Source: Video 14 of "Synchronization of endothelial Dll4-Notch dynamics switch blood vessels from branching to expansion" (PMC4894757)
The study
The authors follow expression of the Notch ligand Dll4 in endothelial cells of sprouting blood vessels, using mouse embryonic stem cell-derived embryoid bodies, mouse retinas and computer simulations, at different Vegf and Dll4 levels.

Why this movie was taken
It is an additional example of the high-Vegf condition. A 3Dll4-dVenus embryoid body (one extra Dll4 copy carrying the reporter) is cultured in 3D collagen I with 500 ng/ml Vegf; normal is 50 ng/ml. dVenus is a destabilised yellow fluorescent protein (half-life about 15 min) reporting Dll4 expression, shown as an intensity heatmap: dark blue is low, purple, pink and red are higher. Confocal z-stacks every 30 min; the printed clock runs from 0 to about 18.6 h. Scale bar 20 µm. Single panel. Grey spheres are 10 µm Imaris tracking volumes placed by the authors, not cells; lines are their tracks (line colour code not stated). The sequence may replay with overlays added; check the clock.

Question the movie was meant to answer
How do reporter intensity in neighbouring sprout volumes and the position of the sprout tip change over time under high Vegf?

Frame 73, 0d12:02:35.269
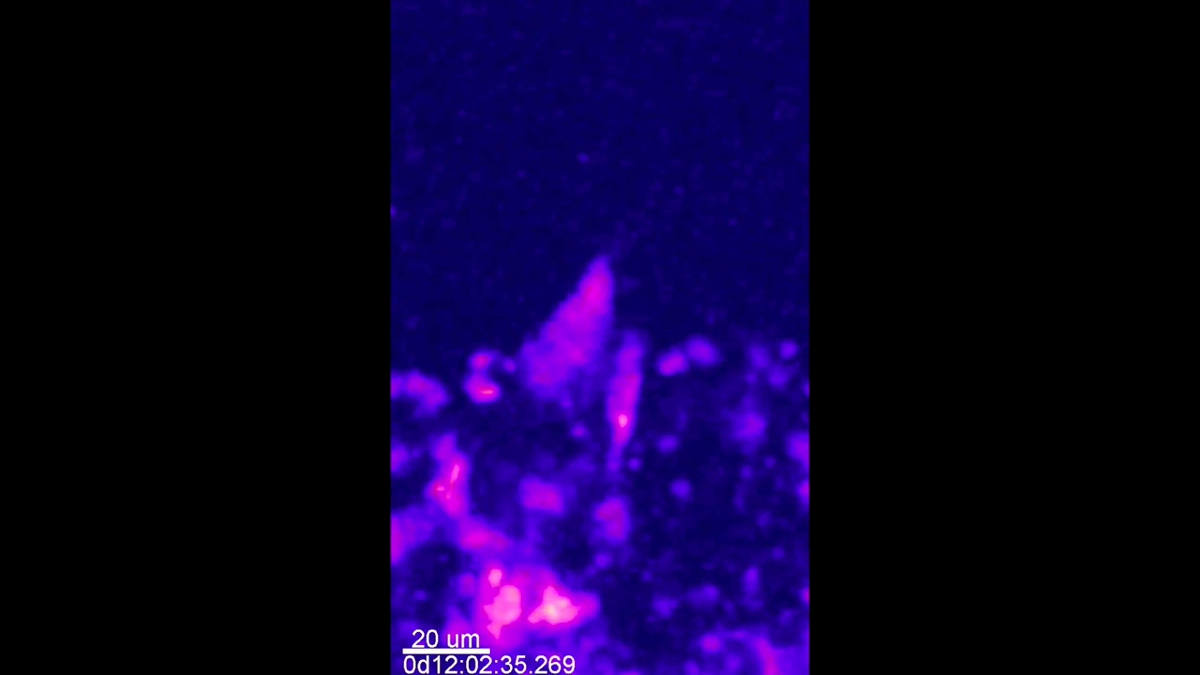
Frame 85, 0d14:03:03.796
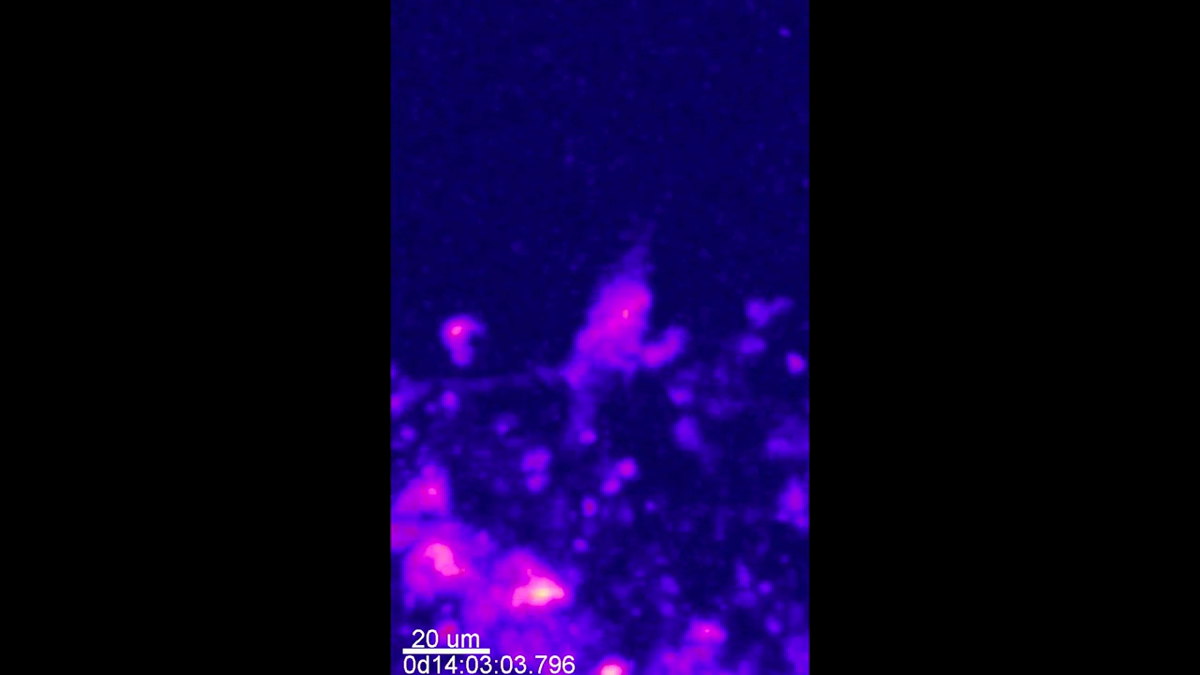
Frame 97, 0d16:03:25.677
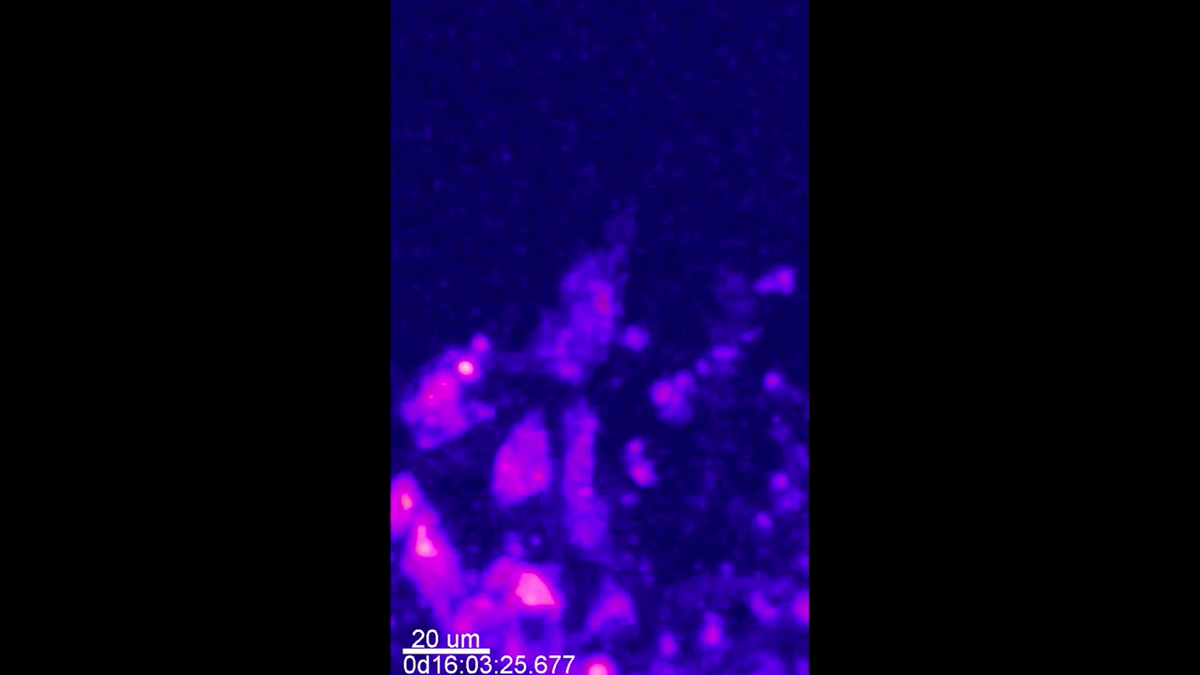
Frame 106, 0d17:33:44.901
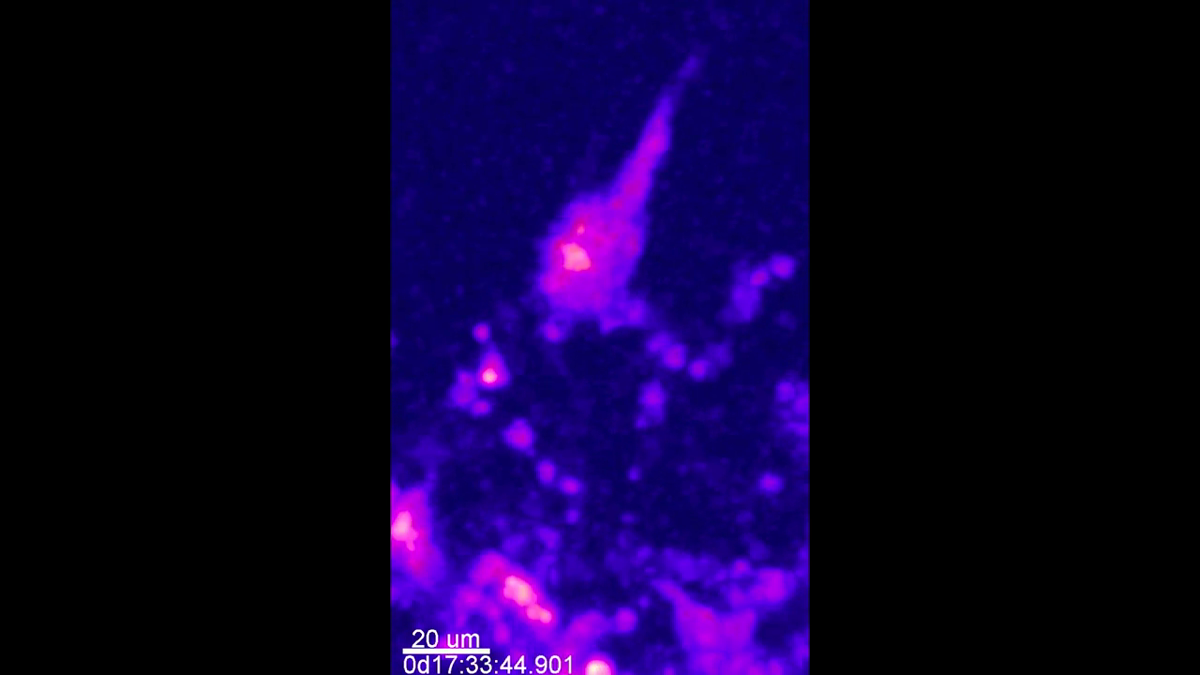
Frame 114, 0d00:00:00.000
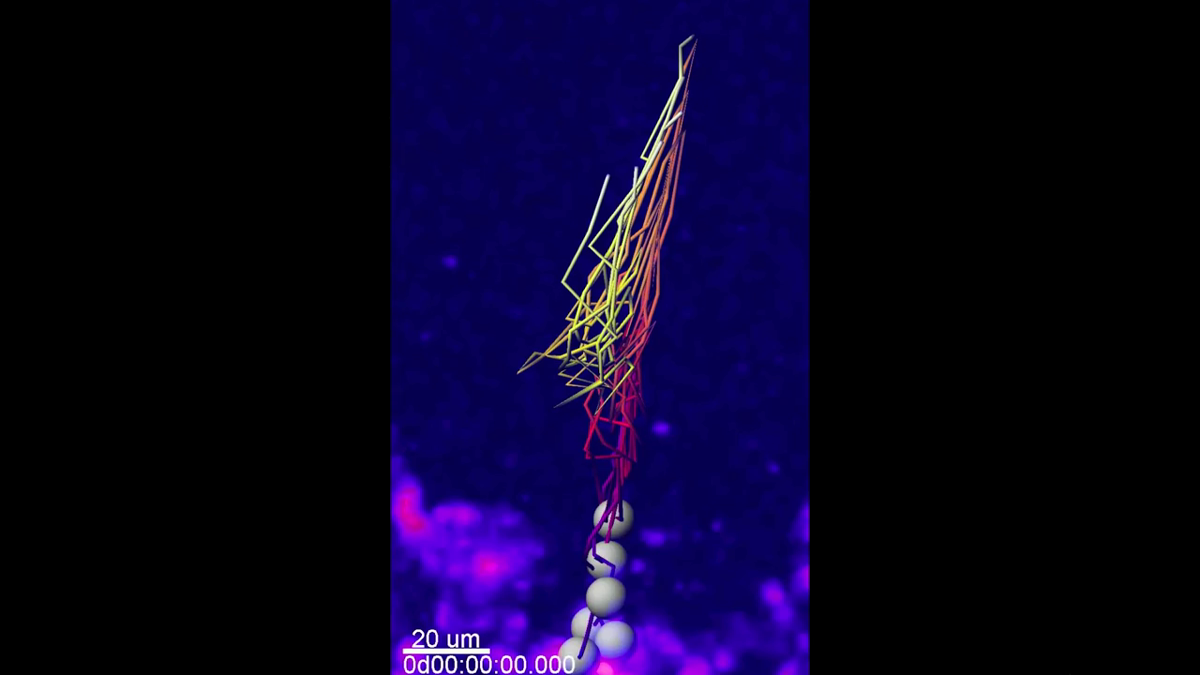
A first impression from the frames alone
A route between sprout and side focus is used first by a retreating arm and later by an incoming cell. Seen: at 12.5-13 h the sprout sends a side arm to the bright focus. By 13.5-14 h the arm has withdrawn, leaving a thin lateral strand. At 16 h a dVenus-strong body lies next to the focus, and by 16.5 h it has stretched from there toward the sprout, which it joins by 17 h. Inference: the earlier arm may have left a retraction fibre or tensed collagen that recruited or guided the later cell, in effect a failed branch turned into a recruitment path. Shared attraction to Vegf, or simple proximity, could explain it too.

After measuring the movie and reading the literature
Cell joins sprout, not along earlier arm's strand
In one movie, a blood-vessel sprout withdrew a side arm that left a thin strand, and two to three hours later one neighbouring cell joined the sprout from that side, but on a steep diagonal through gel the arm had mostly not occupied rather than along the visible strand.

What could not be tested comes first: there is no collagen or membrane channel, depth is projected, and the strand cannot be traced after 14.6 h. Guidance by a leftover strand is therefore unproved and not strictly excluded. The part that can be tested, whether arm and cell visibly used one route, came out against the claim (0 of 1).

The order of events is real, once in one movie. As the sprout falls back at 12.6-13.1 h it spreads a left lobe that touches a bright focus. A thin lateral strand then remains for three time points, 13.6-14.6 h, with contrast 123, 57 and 43 against at most 11.5 in empty gel. A bright body rises from the crowded margin at 15-16 h; at 16.6 h it is a 43 um cell reaching to the sprout, and at 17.1 h the sprout is wider and the body gone.

The strand passes about 13 um beneath the focus and is nearly horizontal, whereas the cell lies at 53 degrees with its upper edge 23-28 um above strand and bridge. Only 3% and 11% of its upper part was lit when the arm was out, and 0% at 16.1 h.

Several measurements go the other way. A faint bridge links body and sprout at 15.6-16.1 h. Ridges near the steep path exceed the empty-gel level, although the focus and debris lie beside it. A second cell joined from the left at 9.5-11 h, before this arm existed, so that arm is not needed for joining; but an earlier left limb at 7-9 h overlapped up to 18% of that cell's area, with ridges of 19-22 near its path. It is thus a partial control only.

Sampled frames of five other movies show no such order (0 of 5), with incomplete sampling and mostly less crowded margins.

The simplest account is exchange of cells between margin and a cycling sprout, which is inferred. The paper shows two separate cells meeting in another embryoid body, plots this sprout's advance, fall and second advance, and reports empty collagen sleeves. Overtaking, turning back and supply from the base are known in aortic sprouts; following stretch lines is known as a model; left-behind tracks are known, with reuse cited in tumours and denied in long-regressed cornea. What remains is one coincidence in time in one sprout, with no evidence of a link.

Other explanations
A. Retraction fibre or tensed collagen guided the cell. For: order in time, same side, bridge at 15.6-16.1 h, strain-bridge model; a left limb also came before the first joiner. Against: visible strand bypasses the focus, fades 13.6-14.6 h, then is untraceable; path differs by about 50 degrees. Untested without a matrix channel. About 10%.
B. The bridge is a fresh protrusion making contact, then the cell swings up with the rising sprout. For: appears with the body. Against: no separate ridge at that height at 16.6 h, when the best ridge is at y 389. Compatible with the best explanation; about 35% as a contributing step.
C. Depth overlap only. For: maximum-type projection, crowded debris. Against: sprout is wider at 17.1 h once the body has gone. About 10%.
D. Late joiner is the 10.5-h joiner shed and returning. For: U-turn cells in aortic sprouts. Against: body seems to come from below left after 15 h. Identity untestable. About 10%.

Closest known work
Nearest: PMC6594931 (opened, passages): live mouse aortic sprouts, cells U-turn and overtake, and branches need cell supply from the base. Same class of behaviour; differs in assay, and no strand is described in the passages read.
PMC4894757 (opened, passages and figures): same assay; retraction, cell meeting, empty sleeves; no sleeve reuse found.
PMC4133044 (opened, passages): model in which cells preferentially follow stretch lines across a gap; the proposed mechanism as a model.
PMC3655287 (opened, passages): vascular islands, rejoining inferred from static tissue; cites tumour vessels regrowing along sleeves.
PMC6863948 (opened, passages): long-regressed sleeves in cornea not reused.
PMC7617726 (title and opening only): migrasomes on retraction fibres.
Left as new: only the order arm, strand, joining in one sprout, without evidence of a link.

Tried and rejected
My first draft said the earlier joiner had no prior strand or arm. That test used the later corridor, not the joiner's own path; the path test found an earlier left limb and ridges above null at 7.5 and 9.0 h, so the claim was withdrawn. Strand tracing at 15-18 h was rejected: debris and cells give contrast 21-93. Drift correction was rejected: crops disagreed, and the first included the fixed overlay. A weak ridge at y 360-373 at 17.1-17.6 h (30 and 22) is ambiguous, neither survival nor loss. dVenus levels were not quantified from the heatmap. First script failed on an import.

